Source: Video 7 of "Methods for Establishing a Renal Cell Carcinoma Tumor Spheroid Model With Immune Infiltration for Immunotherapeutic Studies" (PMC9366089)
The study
The authors set up methods to grow clear cell renal carcinoma cells as spheroids, add human immune cells (PBMCs) and test immunotherapies. In a live killing assay, 2-day-old spheroids of 10,000 RCC7 cells are kept in cell-repellent round-bottom wells alone, with non-activated PBMCs, or with IL-15-activated PBMCs (100,000 per well), each with no antibody, nivolumab or pembrolizumab (both anti-PD-1).

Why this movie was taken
It shows one condition of that assay. The file has no descriptive caption; because no surrounding layer of PBMCs is evident in the first frame, it is probably a spheroid cultured without PBMCs, but this and the antibody treatment are unsure. Single panel: brightfield (grey) with red fluorescence overlaid. Red is propidium iodide, which marks dead cells; the red channel is background-corrected. Incucyte S2, 4x objective, nominally one image every 2 h; the printed clock runs from 0 to 5 d 14 h. No scale bar.

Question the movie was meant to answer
How do the spheroid's size, outline, integrity and red signal behave over the days of culture in this condition?

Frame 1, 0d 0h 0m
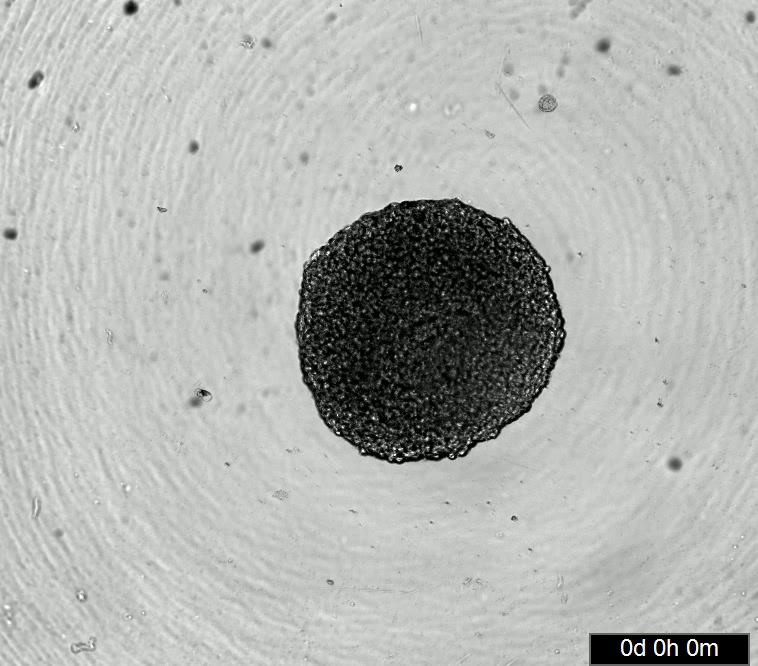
The RCC7 carcinoma cells have assembled into one cohesive spheroid. With no surface to grip in the cell-repellent well, they hold on to each other, probably through cadherins and integrin-bound matrix, and cortical tension draws the aggregate round. In spheroids generally, oxygen and nutrients enter from the rim, so outer cells tend to proliferate while deeper cells may become quiescent or die. Propidium iodide reports death because it enters only cells whose plasma membrane has failed, then fluoresces on binding nucleic acid.

The assay asks whether PBMCs, with or without IL-15 activation and PD-1 blockade, can kill and break up this tissue. No cuff of small lymphoid cells surrounds the spheroid here, so this is probably a tumor-only well, which would reveal the spheroid's own growth and baseline death. Anti-PD-1 would then have few or no T cells to act on.

At the start the spheroid is intact: nearly circular, too thick and dense to pass much light, with a continuous margin where single rounded surface cells make small bumps. Few cells appear to have shed. No propidium iodide signal is evident, so there is little detectable membrane rupture, although dye may not yet have reached the core, and dying cells with intact membranes would stay unlabelled.

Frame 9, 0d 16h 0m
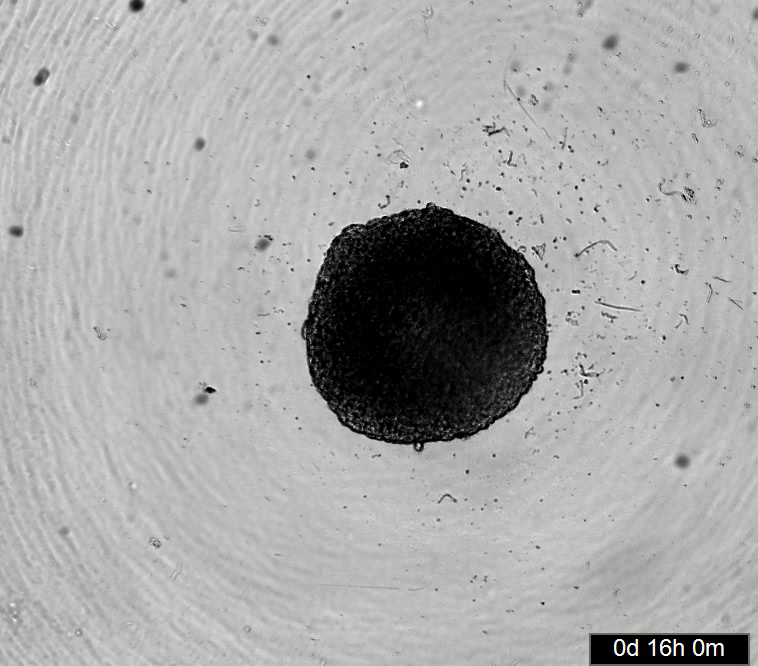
The RCC7 spheroid is compacting: over 16 h its diameter falls steadily by about a tenth, while the margin stays continuous and the interior becomes more opaque. Probably the cells enlarge their adhesive contacts and actomyosin tension pulls them closer. The aggregate may also be rounding up from a flatter disc, which would lengthen the light path through its centre and shrink its outline without losing tissue, so the smaller outline alone is not evidence of killing. Any proliferation is outweighed by this tightening, at least in projected area.

Small particles and strands collect around the spheroid, most clearly from about 6 h. They may be fragments shed from poorly attached or dying surface cells, or medium debris settling into the round bottom. They are too sparse to form a PBMC cuff, so a tumor-only well remains likely. Propidium iodide still shows no clear signal, so membrane rupture remains below detection, and cell loss is a weaker explanation than compaction.

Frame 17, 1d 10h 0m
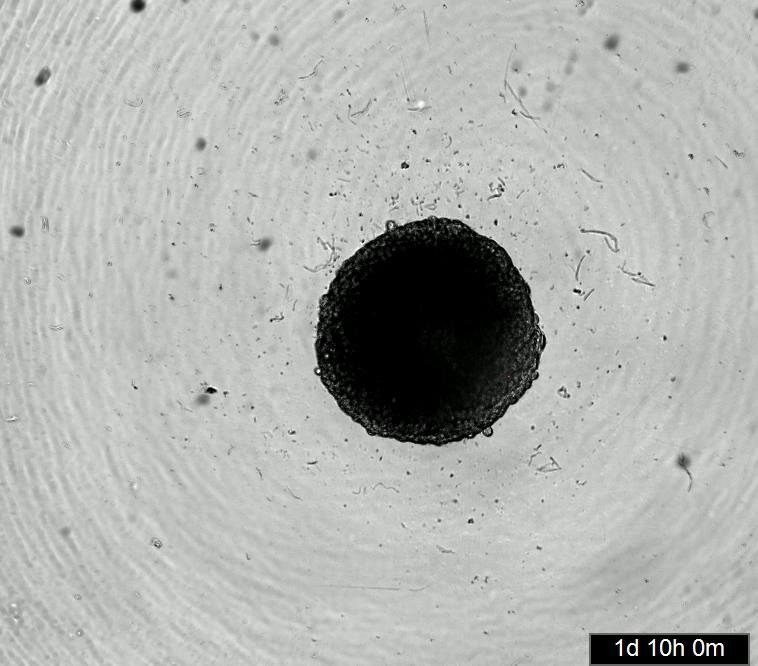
The RCC7 spheroid is still compacting, but more slowly: its diameter falls by about 7% in these 18 h, compared with about 9% in the previous 16 h. This slowing fits an aggregate nearing a balance in which cell-cell adhesion and cortical tension pull inward against the packed cells' resistance to compression. The opaque core darkens and spreads outward, probably through denser packing and a thicker centre; opacity alone does not show necrosis.

The whole body also turns. Corners, flats and protruding rim cells travel together through about 130 degrees in the first 8 h, then swing back by about 20 degrees and onward by about 40. Their changing positions are therefore not evidence that surface cells are rearranging. An unanchored aggregate could be rolled by plate movement or uneven flow. The surrounding debris meanwhile drifts about 45 degrees the opposite way, so a single swirl carrying both is unlikely.

The rounded cells on the rim could be dividing, loosely attached or dying, and these frames cannot separate those states, but they stay attached while the body turns. The debris does not build up on the surface, which argues against PBMCs homing to the tumor. Propidium iodide remains without a clear signal, so the shrinkage still has no detectable link to membrane rupture.

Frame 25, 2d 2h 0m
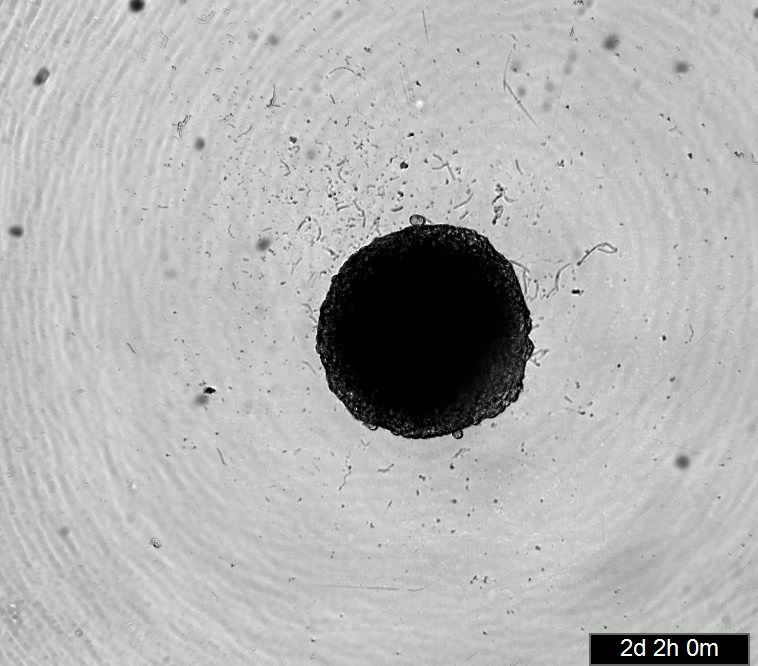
The RCC7 spheroid keeps tightening as one cohesive tissue, but the contraction goes on slowing: it loses about 4% of its diameter over 16 h, compared with about 7% in the previous 18 h. This fits the approach to a mechanical balance between inward tension and packed cells, which it has not yet reached. A slow loss of cells or cell volume could also contribute.

The rounded cells at opposite poles of the rim, and a flattened bulge between them, swing back and forth together: about 50 degrees one way in 4 h, about 35 back in the next 2 h, then about 25 onward and 25 back. The net turn is small, so the spheroid is now rocking where it earlier turned mostly one way, probably as plate movement or medium currents move an unanchored aggregate. The rim cells stay attached through this motion, so adhesion holds even at the surface.

Debris shifts toward one side and some strands touch the rim, but no lymphoid cuff forms. Without clear propidium iodide signal or breakup, killing remains undetected; the opaque core could still hide deep death.

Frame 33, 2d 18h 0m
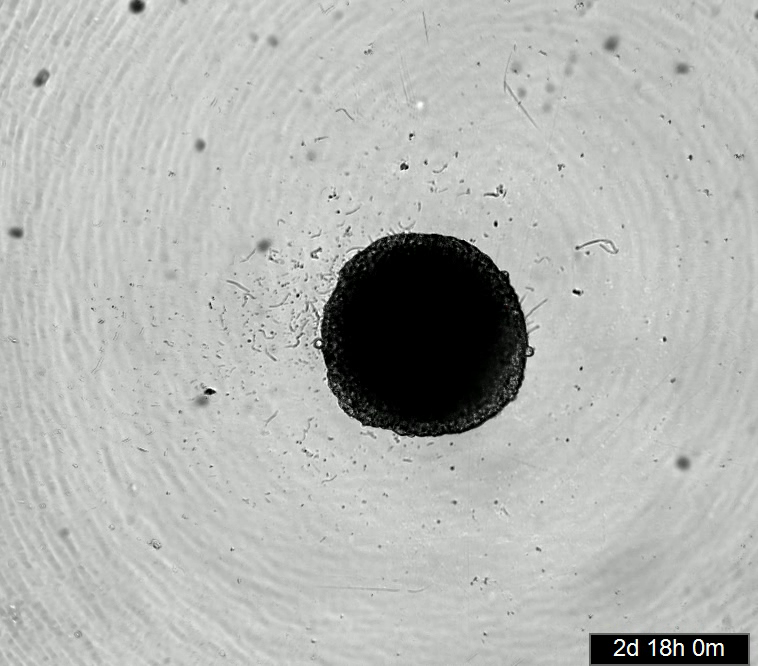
The RCC7 spheroid is still tightening, but ever more slowly, losing about 3% of its diameter in 16 h with no break in its margin. The scalloped stretch of rim can be followed as it turns and becomes shallower, so surface cells are probably being pulled flush by adhesion and cortical tension. Slow loss of cells or cell volume remains possible.

The two protruding rim cells keep their spacing while both travel about 100 degrees the same way, mostly in the first 6 h. The spheroid has gone from rocking back to turning one way as a unit. Nearby debris again drifts around the opposite way, by about 50 degrees, so a single swirl carrying both is unlikely. Rolling in the well or uneven flow could turn it; collective cell crawling, known in some epithelial spheroids, is a less supported guess.

Both rim cells remain attached and exclude detectable propidium iodide, so these particular cells are probably not membrane-ruptured. No PBMC cuff or killing is evident.

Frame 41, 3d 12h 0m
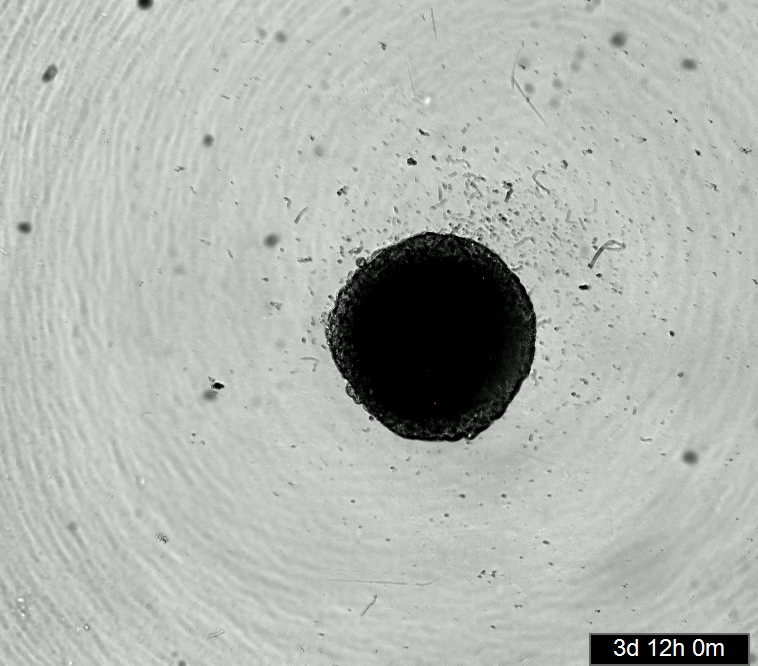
The RCC7 spheroid has almost stopped shrinking. After losing about 4% and then 3% of its diameter in the last two intervals, it loses less than 1% over these 18 h. Contraction may be reaching the limit set by packed cells resisting compression, or proliferation at the rim may now offset tightening and cell loss. Either way, the margin stays continuous and cohesion holds.

A protruding rim cell and a cluster of rounded cells turn together, about 30 degrees one way, about 15 back, then nearly 40 onward, so the tissue again moves as one unit. Debris sweeps about 100 degrees around it in that same overall direction, but without following the reversal and without forming a PBMC cuff; this still argues against one shared swirl.

A few propidium iodide pinpoints now appear over the opaque core. They are smaller than cells and very faint, so they could be camera noise after background correction, or weak signal from a few ruptured cells. They need to persist before I would call this death.

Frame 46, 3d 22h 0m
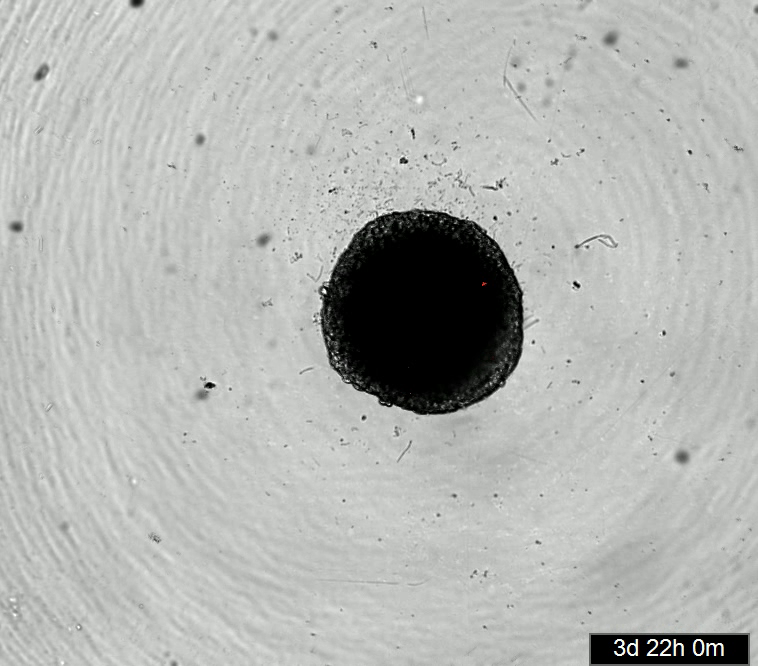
The RCC7 spheroid is close to constant size: its diameter falls by only about 1% in 10 h, the tail of a tightening that has nearly finished. Cohesion holds, with a continuous margin and rounded cells still attached to it.

The rim cells hold nearly steady positions until the last 2 h, when their pattern shifts by a whole-body turn of about 25 degrees, in the direction the fine debris has also begun to drift. The spheroid slides toward that debris by about a tenth of its diameter relative to marks on the plate, mostly in the first 6 h, as an unanchored aggregate would; no PBMC cuff forms.

One propidium iodide spot, brighter and larger than the earlier pinpoints, now lies over the outer part of the core. It is about half as wide as a rim cell, so its size fits a single ruptured cell's nucleus or a nuclear fragment better than noise does, but it appears only at the end. The fainter pinpoints come and go, and none shows spreading death.

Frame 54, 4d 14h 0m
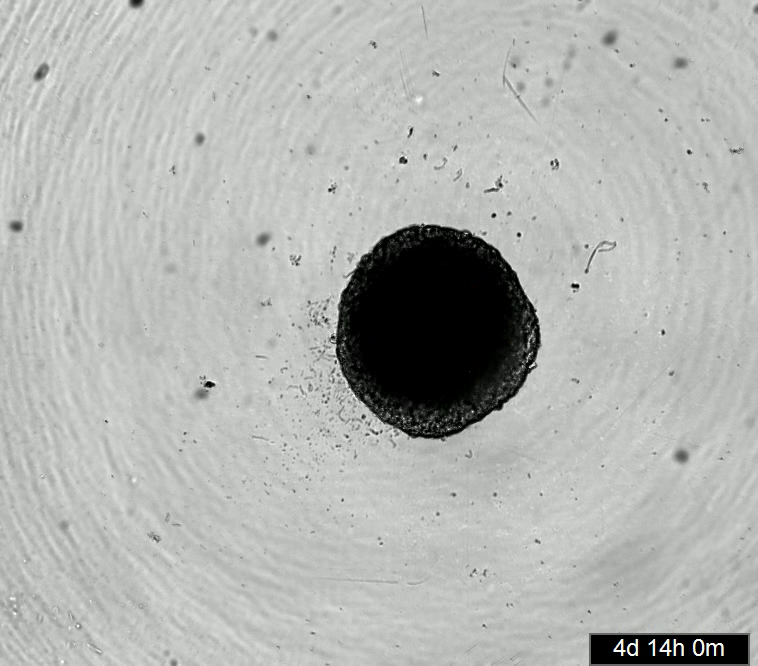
The spheroid is holding its size as one cohesive tissue: averaged over all directions, its diameter changes by less than 1% in these 16 h. A single axis can look longer or shorter as the slightly uneven body turns.

Rim cells travel together through about 130 degrees in the first 4 h and about 35 more by 4d 10h, then swing back by nearly 20 degrees. This time the fine debris circles with them, through about 100 degrees, while distant clumps barely move. The spheroid may drag nearby fluid, or a local swirl may carry both, so shared flow is less excluded than I argued.

One propidium iodide spot at the core's edge moves with a rim cell for about 10 h, and from 4d 8h another shines again where the 3d 22h spot would have been carried by the turning. Both findings support truly ruptured cells or nuclear fragments over noise. Four or so such places are marked by 4d 12h, then nearly all vanish together. Dead cells do not recover, so signal is probably hovering near detection. There is no sustained spread of death, no breakup and no PBMC cuff.

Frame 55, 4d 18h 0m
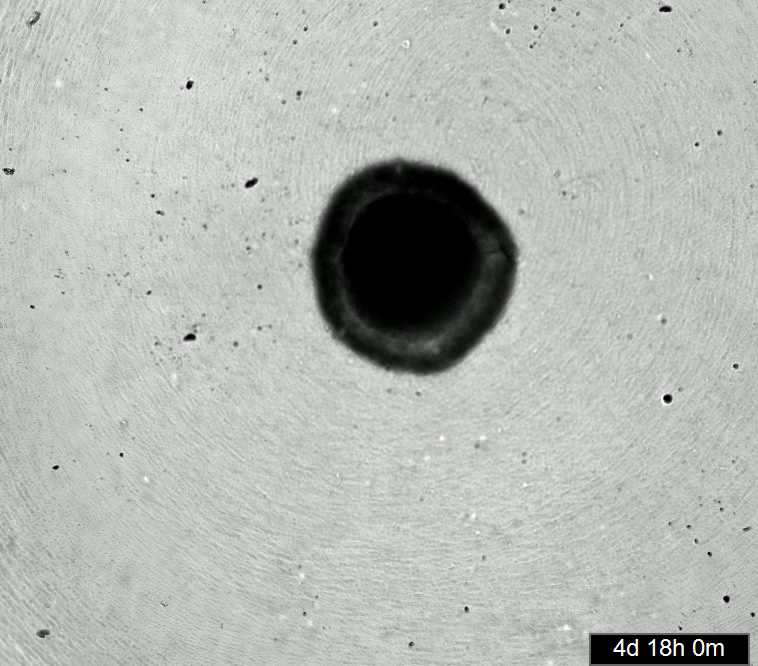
The RCC7 spheroid probably did not change in these 4 h; it remains one cohesive body of the same size. Its diameter matches the previous frame within about 1%, so the plateau holds. Its blunt corner and adjoining flat side move together by roughly 15 degrees, so whole-body turning is small.

The dark outer ring, paler inner band and seemingly smaller core come from the focus moving to another depth, so they should not be read as new viable and necrotic layers. Dark specks that were blurred are now sharp and have shifted together, so they are probably marks on the plate rather than arriving PBMCs. Most of the spheroid's displacement is this same field shift, leaving only a slight residual move.

Fine debris fades with the defocus, which is not evidence of clearance. Rim cells cannot be resolved, and the absence of clear propidium iodide signal is uninformative here, because weak spots would blur below detection.

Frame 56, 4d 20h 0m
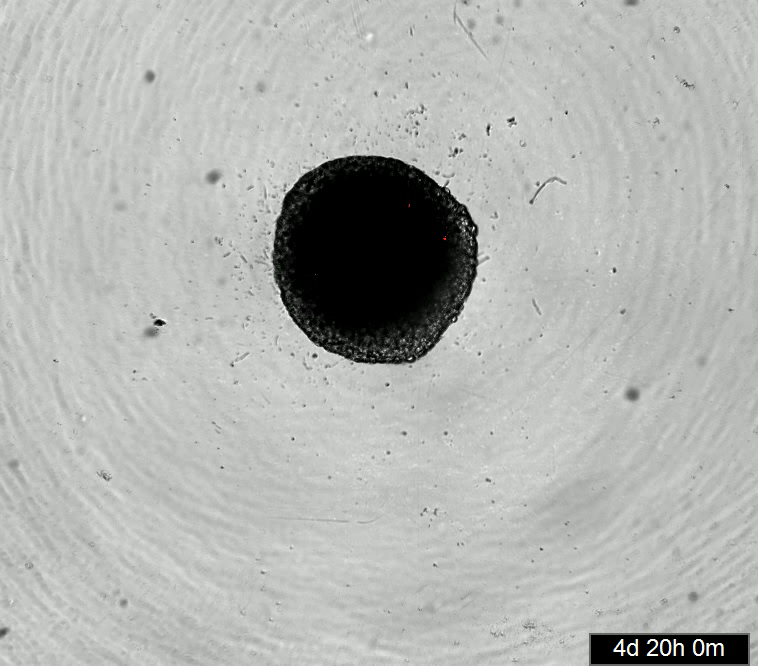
The RCC7 spheroid has come through as the same cohesive tissue, and its size plateau holds. With focus restored, its margin is continuous and granular with packed cells, and rounded cells are still attached along the blunt corner and adjoining flat side. The ring and inner band are gone, confirming that they were optical. The diameter is within 1% of the defocused value, no more than the lost blur at the edge could explain. Relative to the plate marks, the body has barely moved or turned.

Fine particles and short strands again surround the spheroid, so they had not cleared; they remain loose and form no PBMC cuff.

A few propidium iodide points reappear, the brightest a tiny cluster at the core's edge near the blunt corner. Allowing for the body's turning, the two main ones sit where two spots shone at 4d 12h, so they are probably the same ruptured cells or nuclear fragments dropping below detection and coming back. Detectable death remains sparse, but the opaque core could conceal more.

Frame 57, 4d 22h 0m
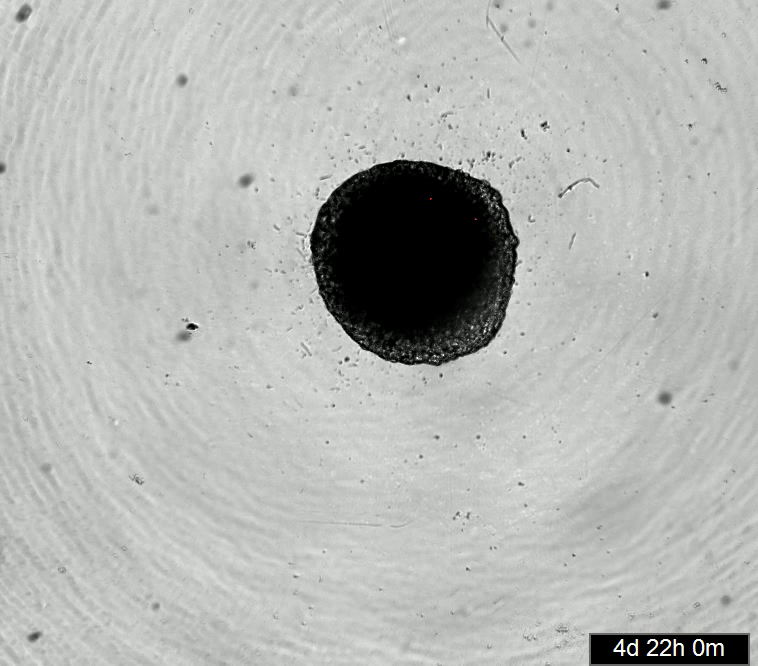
The RCC7 spheroid turns by roughly 20 degrees as one cohesive body, while its diameter stays within about 1% of the last value, so the size plateau holds. The blunt corner and its small rim cells travel together around the margin. About three quarters of the sideways displacement is shared by the plate marks; the remainder, about 5% of a diameter, is real sliding of an unanchored aggregate.

The two main propidium iodide spots turn through about the same angle as the rim and keep their spacing and depth from the margin. Noise would not do this, so they are probably ruptured cells or nuclear fragments lodged in the tissue. They stay tiny, and the fainter third point is lost, so detectable death is not spreading, although the core could hide more.

A short strand nearby seems to have circled the same way while larger clumps stayed put, again fitting local fluid moving with the spheroid. The loose debris still forms no PBMC cuff.

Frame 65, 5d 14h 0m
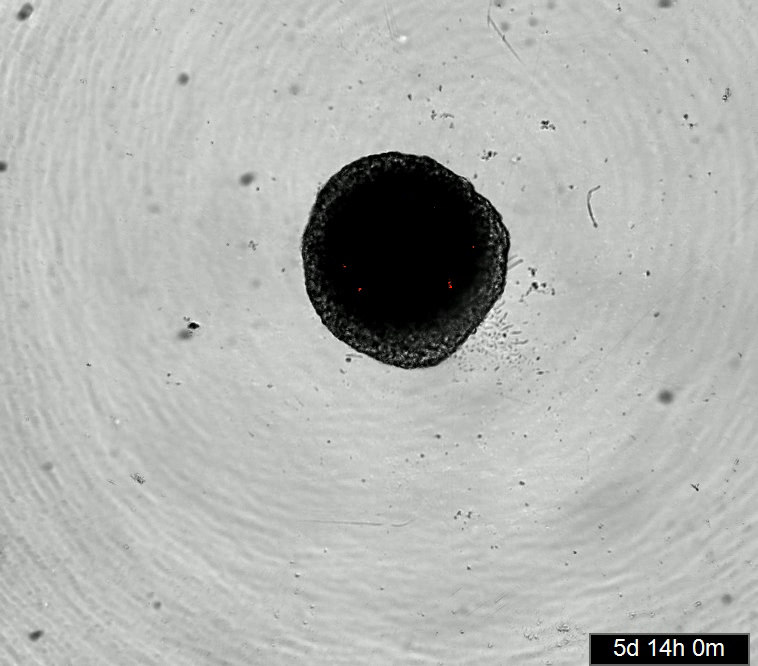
The RCC7 spheroid remains one cohesive tissue, with a handful of persistent propidium iodide-positive places and little sign of spread. Most spots shine where spots were already seen by about 4d 12h, once the body's turning is allowed for; one or two places are new, including one from 5d 8h that lasts to the end. They lie between about half and 70% of the way from the centre to the rim, and their brightness varies between images. They are probably single ruptured cells or nuclear fragments, perhaps where oxygen or nutrients run short. One view cannot tell whether they lie deep or on the underside, and the core remains unreadable.

The diameter averaged over all directions widens by only about 1%; one axis lengthens by 4-5%, mostly in the first 2 h, because the uneven body turns by about 35 degrees. Slow regrowth is possible but small. After that turn the spheroid keeps its orientation within about 10 degrees, while fine debris goes on sweeping through about 60 degrees and gathers beside one flank. My suggestion that the spheroid drags this debris is therefore weakened; local flow fits better.

Overall, the tissue contracted by about a fifth in diameter, mainly before day 3, then stabilised with sparse detectable death. Without breakup or a PBMC cuff, a tumor-only well remains likely.

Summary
RCC7 cells in a cell-repellent well hold one another, probably through cadherins and matrix, and cortical tension rounds and packs the aggregate. The spheroid tightened at a steadily falling rate, losing about 9, 7, 4 and 3% of its diameter in successive intervals of 16-18 h to 2d 18h, while its core became opaque. It was about 19% narrower by 2d 2h and reached its low of about 23% at 3d 22h. It then widened very slowly, by about 2%, to end about 21% below the start; part may be a small change of focus, but slow regrowth is possible. The margin stayed continuous. The body repeatedly turned as one unit, about 130 degrees near the end of day 1, about 100 the same way on day 3, and about 130 the other way within 4 h after 3d 22h. Debris sometimes drifted the opposite way, so one shared swirl does not explain all of it. Propidium iodide, which enters only ruptured cells, gave rare faint points earlier and, from 3d 22h, a few spots that stay at fixed places in the tissue. No PBMC cuff formed.

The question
The movie answers partly. The spheroid shrank in outline (0d 0h, 2d 2h, 3d 22h), then plateaued with at most slight regrowth. It was nearly circular at first and roundest around days 1.5-2.5, with bumps of rounded rim cells, then became smoother but blunter and somewhat angular (5d 14h). It never broke up, and its propidium iodide signal stayed sparse to the end. The rings at 2d 20h, 4d 18h and 5d 2h come from defocus. In the companion movies examined that have PBMC cuffs, propidium iodide covers much of the spheroid by the last days, so the dye can report death in this assay. A companion well without a cuff behaves like this one: it shrinks, then widens slowly, with almost no signal. This well is therefore probably tumor-only and shows no effective killing, but the movie cannot show whether antibody was present or had any effect. One outline does not give volume, and the opaque core may hide deep death or weaken the dye signal.

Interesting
1. Compaction without detectable death. The projected area fell by about 40% at its minimum while propidium iodide stayed almost absent. Adhesion and actomyosin tension probably tightened or rounded up the tissue (moderately sure). Test with a myosin inhibitor such as blebbistatin, E-cadherin blockade, side-view imaging for volume and DNA content for cell number.

2. A few ruptured cells that travel with the tissue. Several spots keep their places in the turning body for a day or more, between half and 70% of the way out from the centre, so they are probably real dead cells or nuclear fragments (fairly sure). They flicker below detection and return, so their count in one image understates them. Nutrient or oxygen stress there is a guess, because one view gives no depth and deeper signal may be hidden. Test with cleared or sectioned spheroids stained for cleaved caspase-3, hypoxia probe and Ki-67.

3. Strands and particles around the tissue. They build up over the first 16-20 h, stay abundant to about 2d 2h and become sparser later, with no steady build-up, which argues against growing microbes. Similar material appears in the companion well without a cuff. They could be shed matrix, cell fragments or medium debris (unsure). Test with spheroid-free wells, DNA and fibronectin staining, and microbial culture.

